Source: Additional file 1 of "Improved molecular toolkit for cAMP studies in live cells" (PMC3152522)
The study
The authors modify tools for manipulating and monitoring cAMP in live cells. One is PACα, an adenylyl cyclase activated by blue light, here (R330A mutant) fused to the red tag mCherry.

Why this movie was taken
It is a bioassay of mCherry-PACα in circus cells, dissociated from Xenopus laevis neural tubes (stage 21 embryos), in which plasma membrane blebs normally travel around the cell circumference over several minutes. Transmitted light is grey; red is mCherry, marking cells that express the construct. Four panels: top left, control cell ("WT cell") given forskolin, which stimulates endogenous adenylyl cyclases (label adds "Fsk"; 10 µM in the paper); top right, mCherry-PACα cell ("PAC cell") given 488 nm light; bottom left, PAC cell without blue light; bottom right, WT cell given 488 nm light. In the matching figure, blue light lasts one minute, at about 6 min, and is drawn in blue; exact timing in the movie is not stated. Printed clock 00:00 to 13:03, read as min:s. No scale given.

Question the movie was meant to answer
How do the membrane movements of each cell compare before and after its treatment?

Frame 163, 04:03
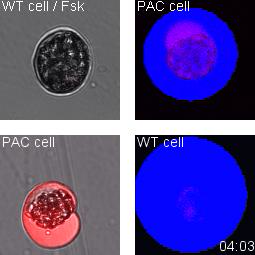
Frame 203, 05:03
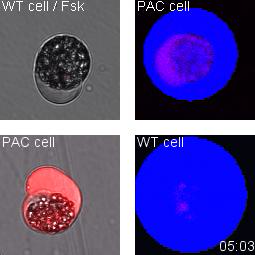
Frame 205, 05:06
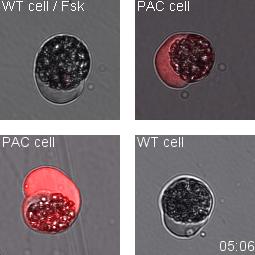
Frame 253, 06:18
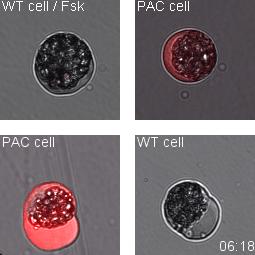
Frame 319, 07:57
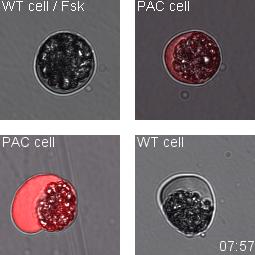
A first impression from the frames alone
In both cAMP-raised cells the front stops first and the bleb is taken back in afterwards. Seen: the PAC bleb stops advancing from about 04:43, loses its notch by about 05:54 and shrinks to a crescent by 06:18. The forskolin-treated bleb halts at about 05:30 and then sinks to a narrow rim. In both cells travel ends before the volume is lost, whichever route stimulates cAMP. Known: bleb retraction generally needs a cortex that reassembles and contracts under the bleb. Inference: if cAMP simply abolished contractility, a bleb might be left stranded and inflated. Continued retraction suggests that front peeling was blocked first, for example by firmer membrane-cortex attachment, while some contraction remained. A pressure drop followed by slow passive elastic recoil is the main alternative. This order is a possible handle on the two mechanisms the notes could not separate.

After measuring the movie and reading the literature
Drug-halted blebs shrink much as before the drug
When cAMP is raised, the travelling blister on two frog cells stops and shrinks away, but before treatment the same two cells already made blisters stand nearly still and shrink (3 of 4 shrinking events counted); what is new afterwards is that no next blister forms, or only minutes later.

What cannot be tested comes first. There is no actin, myosin or ezrin signal, no inhibitor, and one cell per treatment, so the proposed mechanism is untested here.

A circus cell carries one large bleb that peels membrane at its front. The first reader saw that under raised cAMP travel stops first and the bleb shrinks afterwards, in both treated cells, and suggested that peeling was blocked while contraction remained.

The order holds, weakly, in 1 of 2 treated cells. In the forskolin cell the front stops at frame 219, about 05:27; clear area and height begin to fall 11-13 s later, but outline excess and cell area turn down at arrest or within about 4 s. In the PAC cell the front slows in blue light but does not stop at 04:43. It advances until about frames 213-220, while the bleb is already shrinking: clear area falls from 333 to 218 px over frames 205-220. Part of that advance straddles the change of imaging mode.

The useful test is each cell's own past. The two treated cells had four shrinking events before treatment. In three the front was nearly still. One, frames 111-135 of the forskolin cell, matches the drug event closely: front stop first, shrinkage 10-13 s later, height slope -0.38 against -0.41 px/frame. One event went the other way, shrinking while still advancing, and the single PAC event flattened without losing outline excess. The unlit PAC cell never shrank its bleb this way, and the blue-lit control had at most two of eight events with a still front. So stop-then-shrink is one ordinary ending in the treated cells, not a rule for circus cells; its appearance after treatment is no sign of a cAMP-specific mechanism.

What differs after treatment is the sequel. In the forskolin cell no large bleb follows from about frame 250 to the end. In the PAC cell one returns near 09:25, stands still and shrinks. Loss of re-initiation is seen; whether attachment, pressure or contractility is responsible is not. Volume loss is not shown either: projected area falls only about 5-11%.

The paper reports the arrest in many cells, and Figure 1B shows the bleb gone minutes later, without the order; Figure 2B shows that the forskolin cAMP response builds over minutes. The other movie shows embryos. The nearest paper opened, a bleb review, already describes retraction after cortex reassembly. What is left as new is a single-cell comparison of retraction before and after forskolin, worth little without more cells.

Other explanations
1. Firmer membrane-cortex attachment stops peeling while contraction persists (finder's reading). For: 11-13 s lag by two measures in 1 of 2 treated cells; cAMP-EPAC/PKA-ezrin link in HEK cells (abstract only). Against: in the PAC cell area falls while the front advances; the same lag occurs once without drug, so the order is no signature of cAMP. It could still be how re-initiation is blocked. About 0.15. Needed test: ezrin/actin imaging, not run.
2. Falling contractility and pressure, then passive recoil. For: PAC front slows gradually while the bleb shrinks; PKA-RhoA inhibition in prostate cells (abstract only); passive cortex contraction is allowed in a retraction model. Against: shrink slopes after forskolin are not clearly slower than in the same cell untreated (height -0.41 vs -0.38; excess -18.3 vs -22.4). About 0.15. It also predicts halt-then-retract, so the order cannot separate it from rival 1. Needed test: blebbistatin/ROCK inhibitor, not run.
3. Redistribution or rounding without volume loss. For: projected cell area falls only about 5% (forskolin, 3170 to 3010) and about 11% (PAC, 2517 to 2240) while a rim or crescent persists. Untested in 3D; probably contributes to any account. About 0.1 as the whole account.
4. Imaging-mode artefact: explains the PAC area step at 204/205 and may explain the early '04:43' stop, since transmitted light is omitted. It does not explain the forskolin arrest.

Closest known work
PMC9337749 (opened, selected passages), nearest: review of bleb initiation, growth and retraction; the reformed cortex contracts to retract the bleb or form a consecutive one. Same: stop, then retract, then next bleb. Differs: no circus-cell cAMP test.
PMC3152522 (opened): same cells; reports arrest, not order.
PMC4632591 (opened, selected passages): retraction model, cortex retraction plus membrane shrinkage. No cAMP, no travelling bleb in the passages read.
PMC3863412 (opened, selected passages): Xenopus germ cells; myosin II-driven retraction after bleb formation stated as background.
PMC13483959 (opened, short record only): cAMP/PKA sustains blebbing in melanoma, the opposite sign.
PMC4547084, PMC3510439 and PMC11378911: abstracts only; leads on ezrin, RhoA and sequential ERM/myosin activation.
Olson 1996, cited for circus cells, was not found.
Left as new: only the within-cell before/after comparison of shrink order and slope, in one forskolin cell.

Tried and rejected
The yolk convex-hull segmentation missed thin crescents and was replaced. Area comparison across frames 162/163 and 204/205 was rejected because of the mode change. Curvature notch tracking was too noisy to date the stop. Breakpoints for PAC area after light are unstable (clear area CI 209-238), so no single onset is quoted. The front breakpoint for frames 20-42 (38.5) marks loss of the bleb, not arrest, and was not used as a stop time. My earlier broad wording that each bleb normally ends this way was withdrawn: the counted events do not support it for all cells. Total red signal was not used as volume.

